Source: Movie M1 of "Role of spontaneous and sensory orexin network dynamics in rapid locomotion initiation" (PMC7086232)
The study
The authors record and manipulate hypocretin/orexin neurons in the lateral hypothalamus of awake mice and ask how their activity relates to movement and sensory stimuli.

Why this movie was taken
It is an example of volumetric two-photon imaging through an implanted GRIN lens in a head-fixed mouse free to run or rest on a disk treadmill, apparently in a dark room without sensory stimuli. Wild-type mice received a virus expressing the calcium sensor GCaMP6s under the orexin promoter (brighter when calcium rises). Top: all five planes merged, one colour per plane. Middle: planes 1 (top) to 5 (bottom), in grey. Below: running ('run') and traces of eight cells, numbered as the pale ovals; a vertical line moves along the traces. Purple circles are not explained. Scale bar 100 µm. The stated volume rate is 5.1 per s; the trace axis (to about 8000) has no unit and playback speed is not stated.

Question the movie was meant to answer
How does the activity of individual orexin neurons behave around self-initiated running bouts, and is it the same in all cells?

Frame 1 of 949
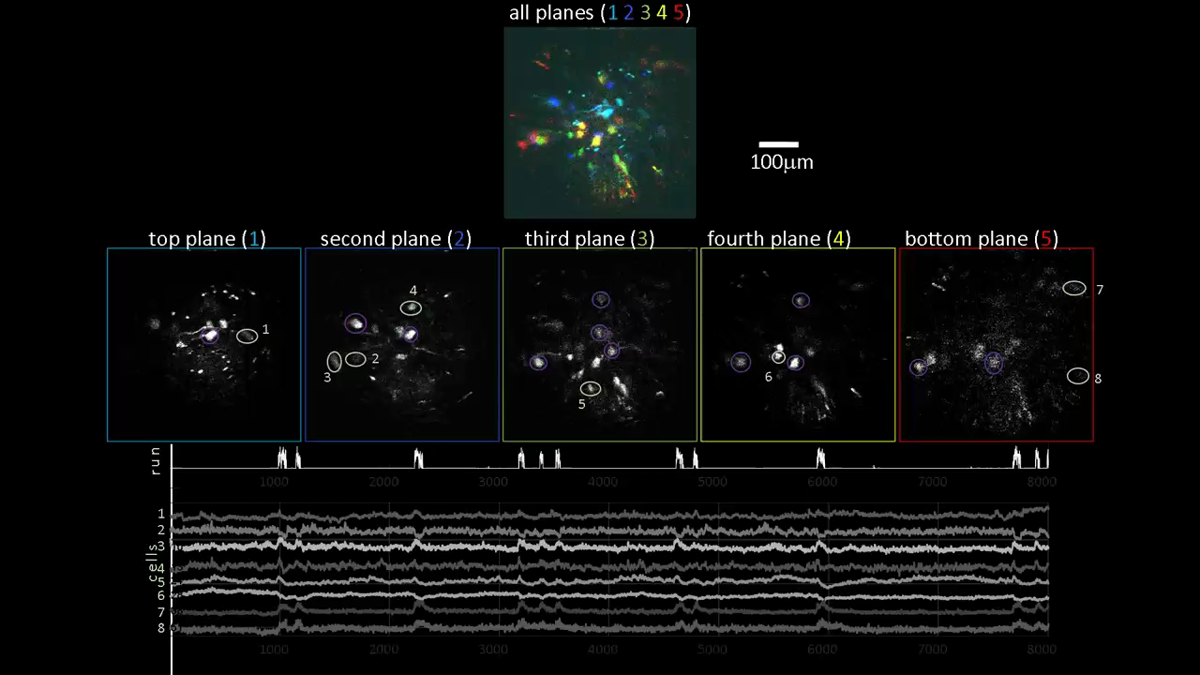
Orexin neurons, a sparse population in the lateral hypothalamus, send axons through much of the brain and release orexin peptides along with co-transmitters such as glutamate. In other work they promote wakefulness, arousal and movement, and many fire spontaneously even without strong input. Each spike opens voltage-gated calcium channels, and GCaMP6s reports the resulting calcium rise, smoothed over roughly a second or more, so it follows changes in firing rather than single spikes. The five planes sample scattered somata and some thin processes, letting neighbours be compared as the mouse chooses to run; with no deliberate stimulus, the drive should come mainly from internal state and movement.

The mouse is now at rest: the time line stands at the start, where the run trace is flat, well before the first bout near 1000. Cell 6 is bright while 7 and 8 are barely visible, but this need not mean different firing, since sensor expression and depth also set brightness.

The full traces, already drawn, suggest mixed responses: cells 3, 7 and 8 rise around the bouts, 2 and 6 dip, and 5 usually peaks briefly and then sinks. That argues against one uniform arousal signal, and the coming frames can test it.

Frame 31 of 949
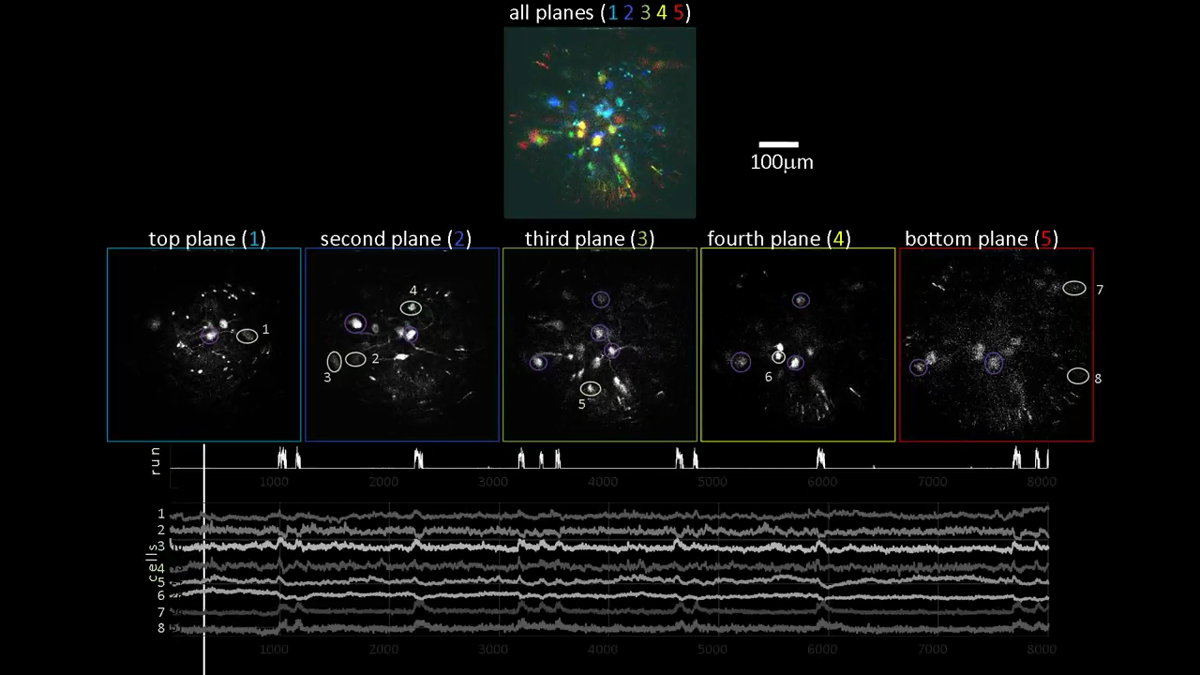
The mouse stays at rest, and its orexin neurons keep up a varied background activity instead of falling silent or rising together. As the time line advances to about 300, running remains flat; calcium in cells 4, 5 and 6 climbs, cell 3 falls from a brief high at the very start, cell 1 steps down, cell 2 fluctuates, and 7 and 8 stay near baseline. If the axis counts volumes, this is about a minute, so the climbs are too slow for single spikes or sensor decay. In cells 5 and 6 they probably reflect gradual changes in tonic firing, set by intrinsic pacemaking, synaptic input or arousal.

Some of this may be the tissue settling into focus as imaging begins: an unmarked bright structure and its processes in the second plane brighten, while a circled soma at the edge of the bottom plane fades by about a third.

Cell 6 is now well above its starting level, leaving room for a fall if running suppresses it, whereas 7 and 8 are quiet and have room to rise.

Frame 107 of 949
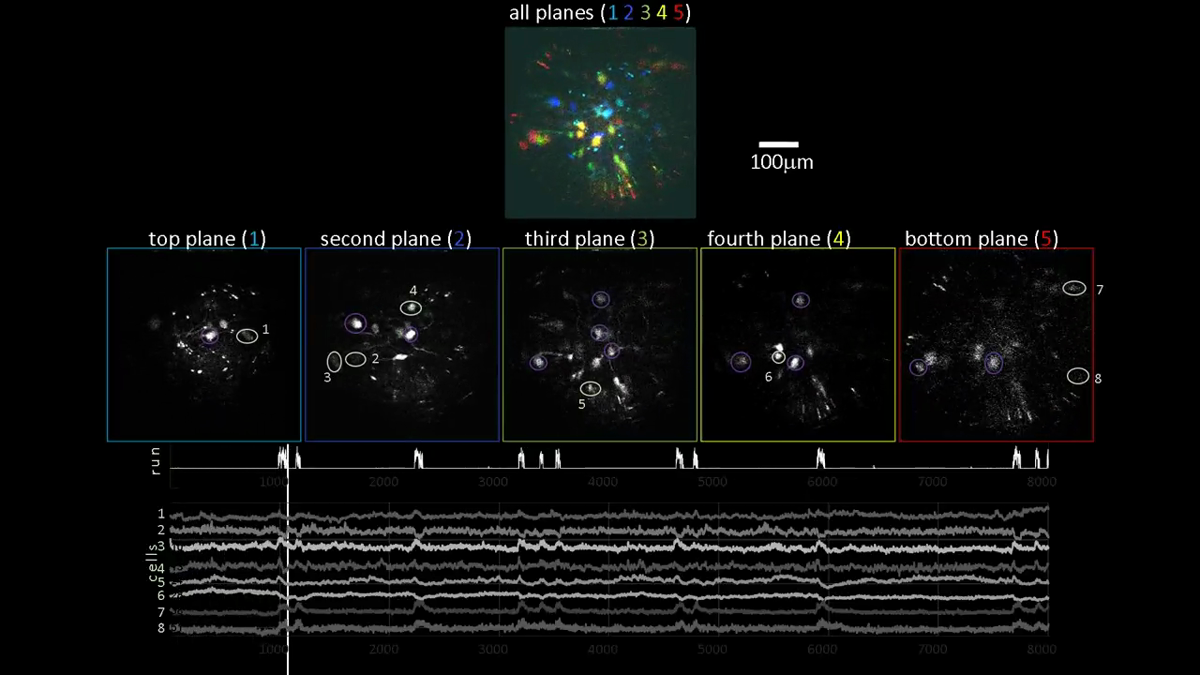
The mouse has just finished its first running bout, and its orexin neurons have split into different responses. After a long rest, cells 7 and 8 rise from their quiet baseline around run onset, and soma 7 is easier to see now, in the pause before the next short bout. Cell 3 also rises, and cells 4 and 5 give a brief peak near onset before dropping. Cells 2 and 6 fall instead. Circled somata without traces divide too: one in the second plane dims by about a fifth, while the uppermost in the third plane brightens by about a third.

If the axis counts volumes, the bout lasted about 14 s, so the plateau in cell 7 suggests sustained firing, while 4 and 5 may signal mainly the onset. Cell 2 is already back up as the run ends, but 6 stays low, which makes brain movement alone an unlikely cause of its fall. Excitatory input probably dominates in 7 and 8, whereas GABA or serotonin, both of which inhibit orexin neurons in slices [PMC5099903], could hold down 2 and 6. Calcium alone cannot identify these inputs.

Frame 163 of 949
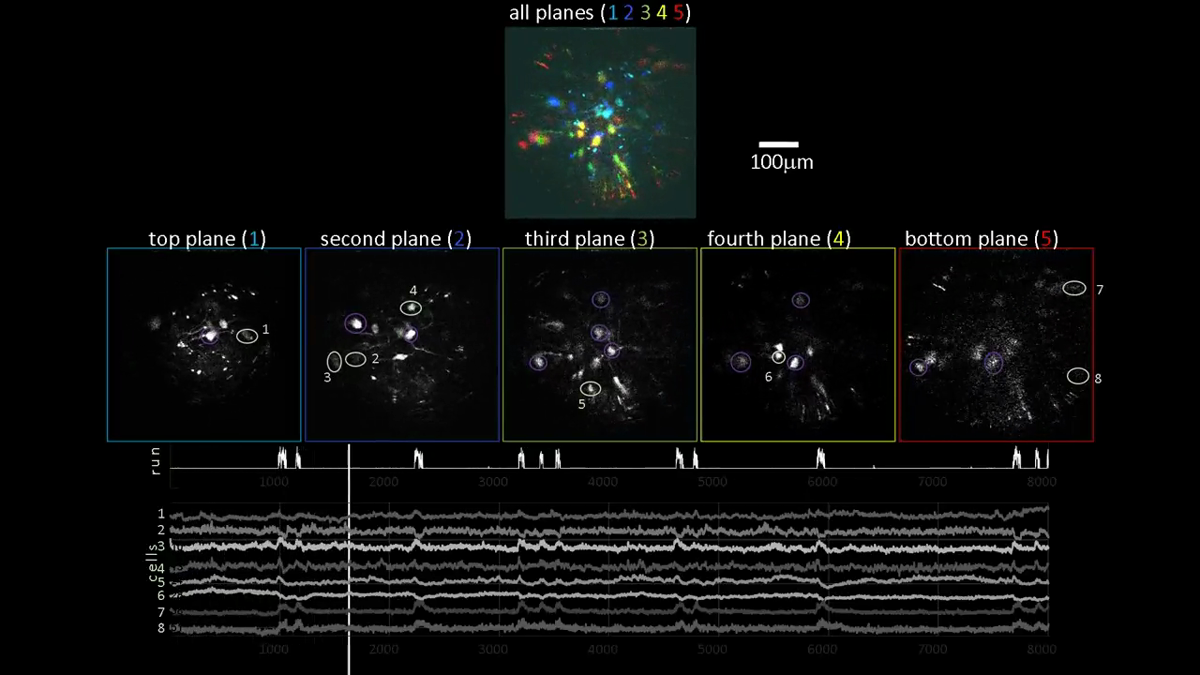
The mouse makes one more short run and then settles into a long rest, and the orexin neurons return to their resting states at different speeds. Cells 3, 7 and 8 rise again with the second bout, so their first response was not a one-off, then drop back soon after it ends; the somata of 7 and 8 have faded again. Their excitatory drive therefore seems tied to the running state rather than to lasting arousal.

The two run-suppressed cells part company. Cell 2 dips again only while the mouse runs and then briefly overshoots, as if inhibition lifts at once and leaves a rebound. Cell 6 stays low through both bouts and the pause; its recovery then takes about 25 s if the axis counts volumes, to a level below the one before running. This is longer than expected from GCaMP6s kinetics alone, so its firing probably recovers slowly, perhaps as lingering inhibition fades or pacemaking builds up. Cell 5 also drifts upward and its soma is brighter. Rest thus favours some orexin neurons while others fall quiet.

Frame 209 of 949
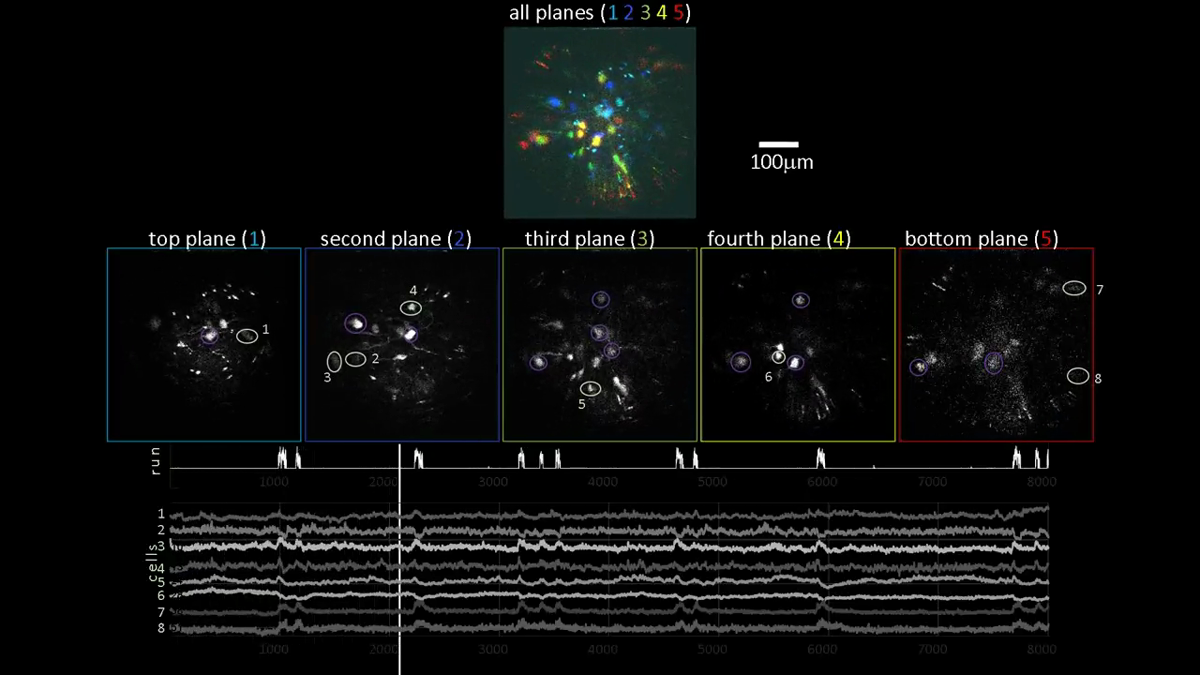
The mouse rests throughout, and its orexin neurons show no shared burst, but some become active without running: the time line moves from about 1630 to 2090, just short of the next run. Cell 5 swells to a peak near 1800 and sinks again, and cell 4 peaks near 1910 at about the height it reached at the first run onset. Cell 4's peaks therefore do not mark movement alone; arousal, or a twitch that does not turn the wheel, could also drive it.

Cells 7 and 8 stay at baseline and their somata remain faint, while cell 3 shows only small fluctuations. If the axis counts volumes, this is about 90 s with no run-sized rise in these cells, which strengthens the link between their activation and running, although weaker spiking could escape the sensor.

Cell 6 levels off, still below its height before the first bout, so its recovery is incomplete. Its tonic firing may have settled at a new set point, though bleaching or slow focus drift could also lower the signal.

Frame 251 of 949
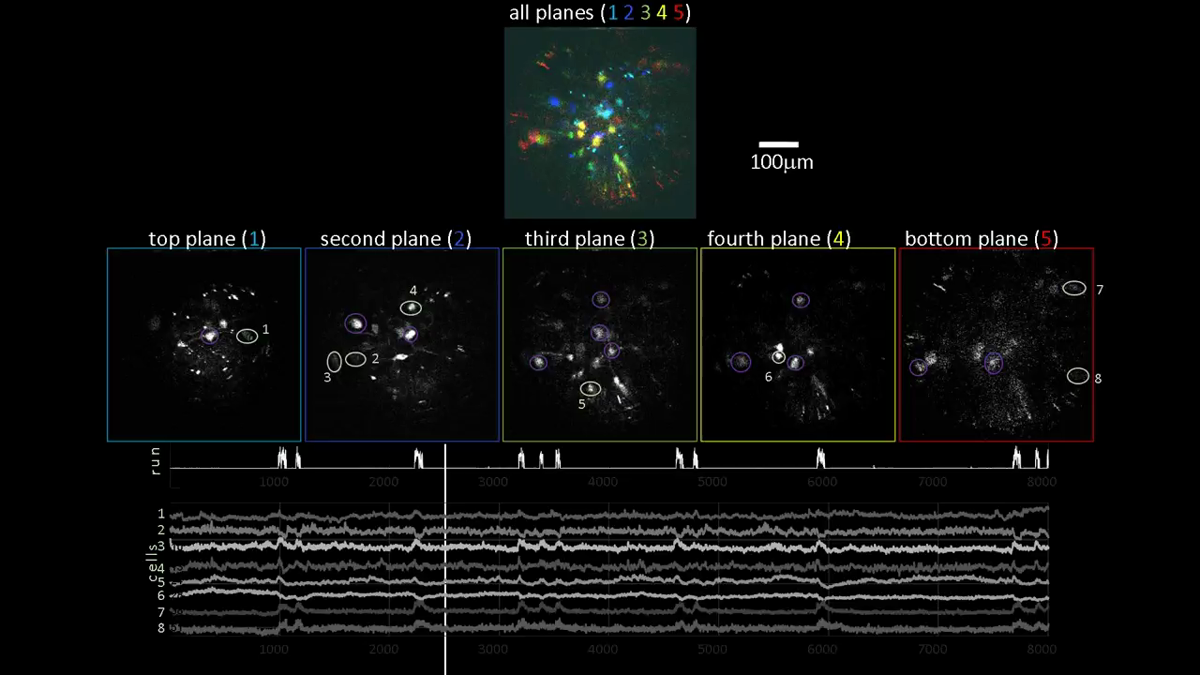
The mouse runs once more and then rests, and its orexin neurons repeat the divided response. Around the bout at about 2220 to 2290, cells 3, 7 and 8 rise while 2 and 6 fall; the time line then moves on to about 2500. The circled somata repeat their signs as well: the one in the second plane dims and the uppermost in the third plane brightens. The same cells keep their signs after a long quiet period, so these look like stable properties of each neuron's inputs rather than chance. Opposite changes within the second and third planes also make a focus shift of one depth an unlikely cause.

Cell 5 again peaks briefly at onset, then drops and stays low. Cell 4 shows only a small onset peak, no larger than its fluctuations at rest, so its link to starting a run is loose.

Cells 7 and 8 are back near baseline. Cell 2 recovers almost as soon as the run ends. Cell 6 regains half its loss in about 10 s, if the axis counts volumes, and nearly all of it in about 30 s, a slow release much like the one after the first pair of runs.

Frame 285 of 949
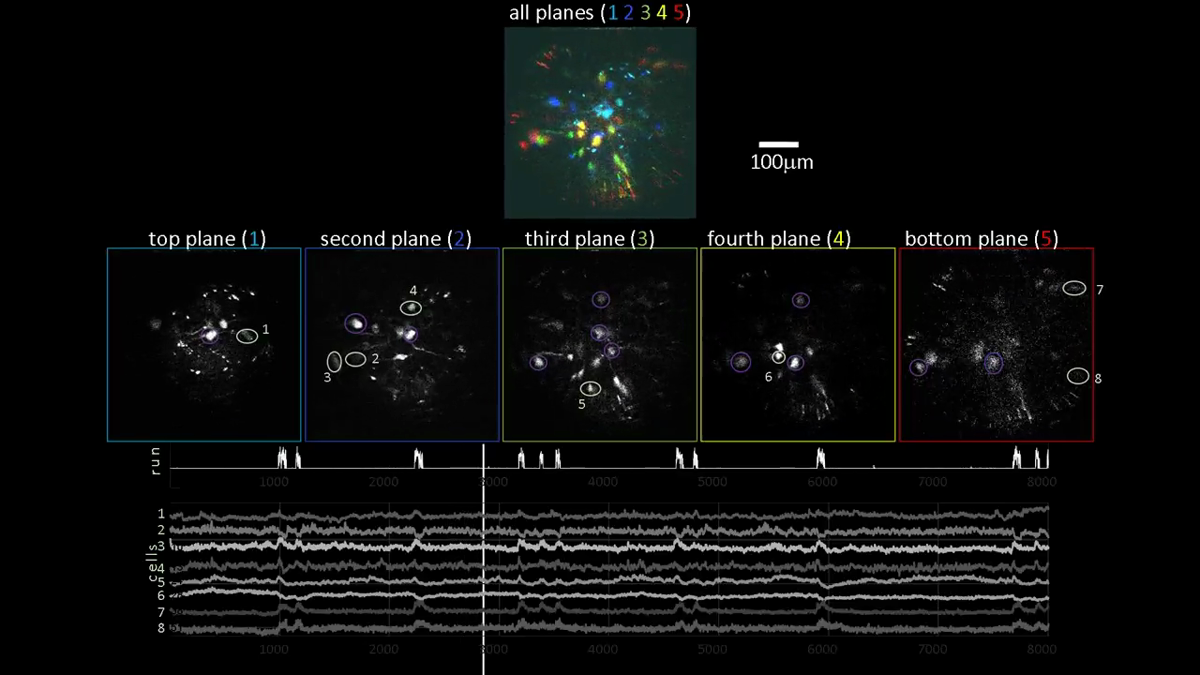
The mouse keeps resting, and its orexin neurons stay in the resting pattern: the time line moves from about 2500 to 2860 with running flat, roughly 70 s if the axis counts volumes. Cells 7 and 8 remain near baseline with barely visible somata, and cell 3 shows only small fluctuations, so their excitatory drive still seems to be absent without running.

Cell 6 creeps upward, beyond where it stood at the start of this rest, and its soma brightens slightly. A rising signal fits slowly returning tonic firing better than continuous bleaching, which would keep lowering it. Cell 5 also edges up, with a few small peaks, so the two cells may share a slow input that grows as rest goes on.

Cell 4 flickers in the second plane without a lasting rise or fall. Cell 2 dips briefly near 2800 with the wheel still, so it too can fall without running, though less than during a bout.

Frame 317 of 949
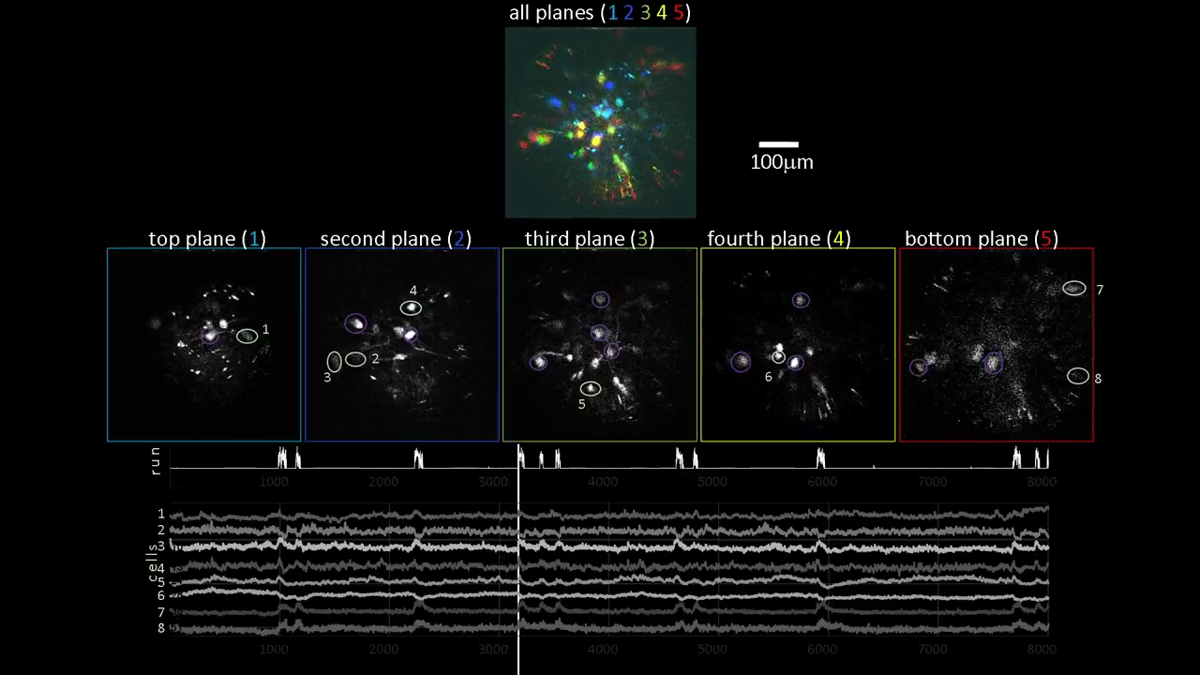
The mouse ends its long rest and starts a new run, and part of the orexin population is switching on with it. The quiet pattern holds until the time line reaches run onset near 3160, apart from a small peak in cell 5 near 2990 with the wheel still. Then soma 7 more than doubles in brightness and 8 brightens, while cells 4 and 5 peak and the trace of cell 3 jumps. If the axis counts volumes, this happens within about 4 s after minutes of quiet, so these cells probably receive a rapid excitatory drive linked to starting to move.

Cell 4 peaks here much more strongly than at the previous bout, so its onset response varies from run to run. Other structures in several planes also change abruptly, so brain movement at run onset may add to the brightening.

Cell 6 is still bright. Its fall may lag because calcium and GCaMP6s take time to decay even after firing drops, or because inhibition arrives later.

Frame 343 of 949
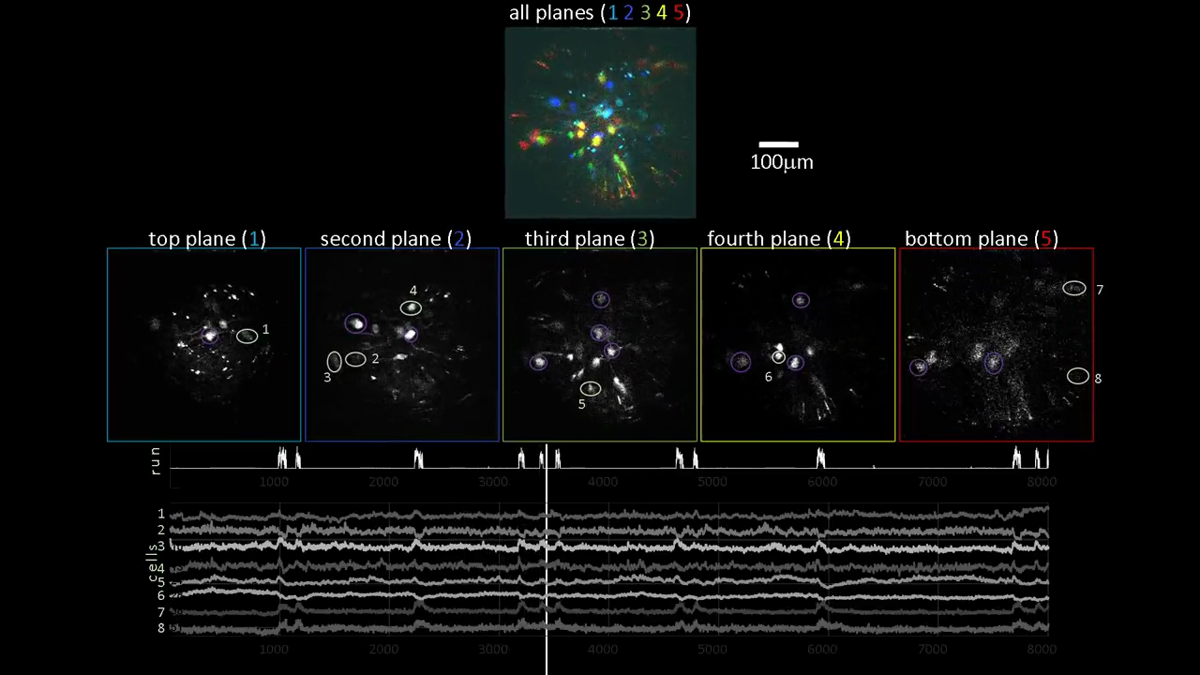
The mouse finishes the run, pauses for about half a minute if the axis counts volumes, makes a shorter second run near 3360 to 3390 and has just stopped again. Its run-activated orexin neurons follow each bout: cells 3, 7 and 8 rise, sink in the pause and rise again, less than before. This re-engagement fits a drive that starts and stops with running, with GCaMP6s smoothing the edges.

Cell 5 peaks at the onset of each run and drops after it, so its brief excitation does not need a long rest to recover. Cell 4 peaks sharply at the first onset but gives only a lower, broader rise at the second. Brief excitation overtaken by inhibition, or adaptation, could shape both, although a brain shift at onset could exaggerate the peaks.

Cells 2 and 6 dip with each run. Cell 6 reaches its low near the end of the first run, as its delayed fall suggested, and regains only part of it in the pause, so its suppression partly bridges the two runs.

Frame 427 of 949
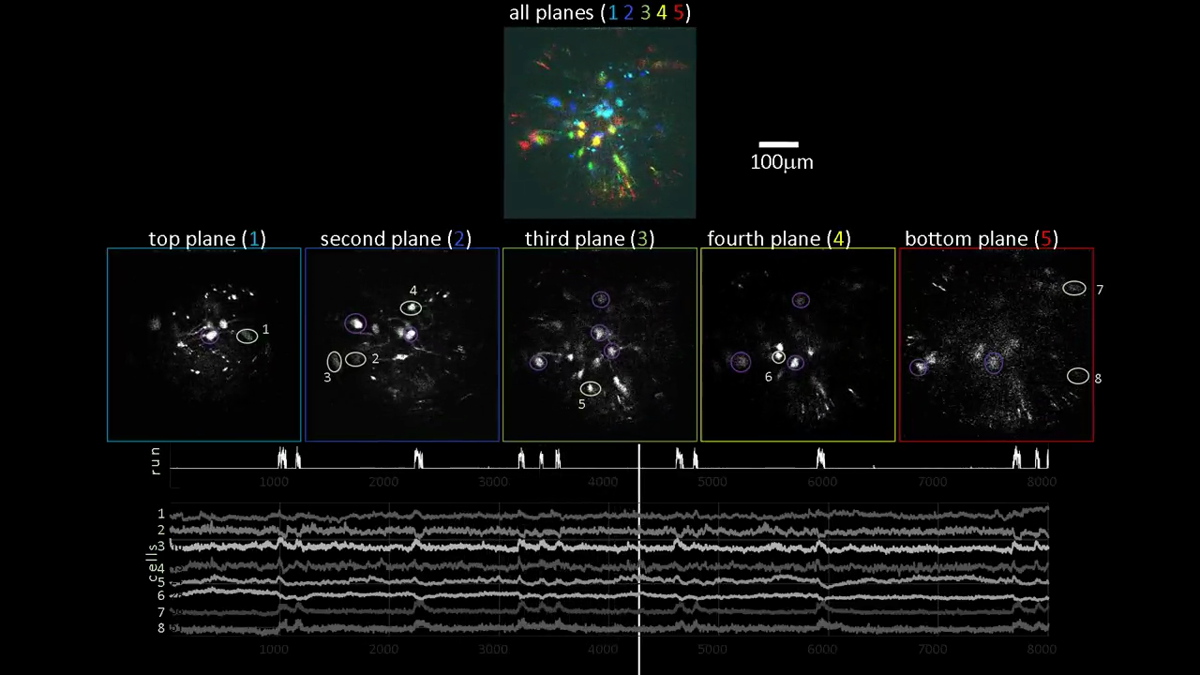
The mouse makes a third short run from about 3500 to 3550 and then rests, and its orexin neurons shift from the running pattern to one in which other cells become active. Cells 3, 7 and 8 rise once more with this bout and sink soon after it, while 2 and 6 dip slightly. For 3 and 8 the rise is no smaller than at the second run, so their drive shows little sign of fatiguing across closely spaced bouts. Cell 5 again peaks briefly with the run.

Cell 5 then stays low for much of the rest and rises from about 4050, with small repeated peaks on top, and its soma is clearly brighter. Cell 6 rises with it rather than climbing steadily since the run, so a slow input shared by these two cells, perhaps tracking arousal, is more likely than simple recovery from inhibition. In other mice, individual orexin neurons rise or fall with pupil size, a measure of arousal [PMC10322704]. Cell 4 also flickers up late in the rest. Cells 7 and 8 stay quiet, so this activity does not recruit the running response.

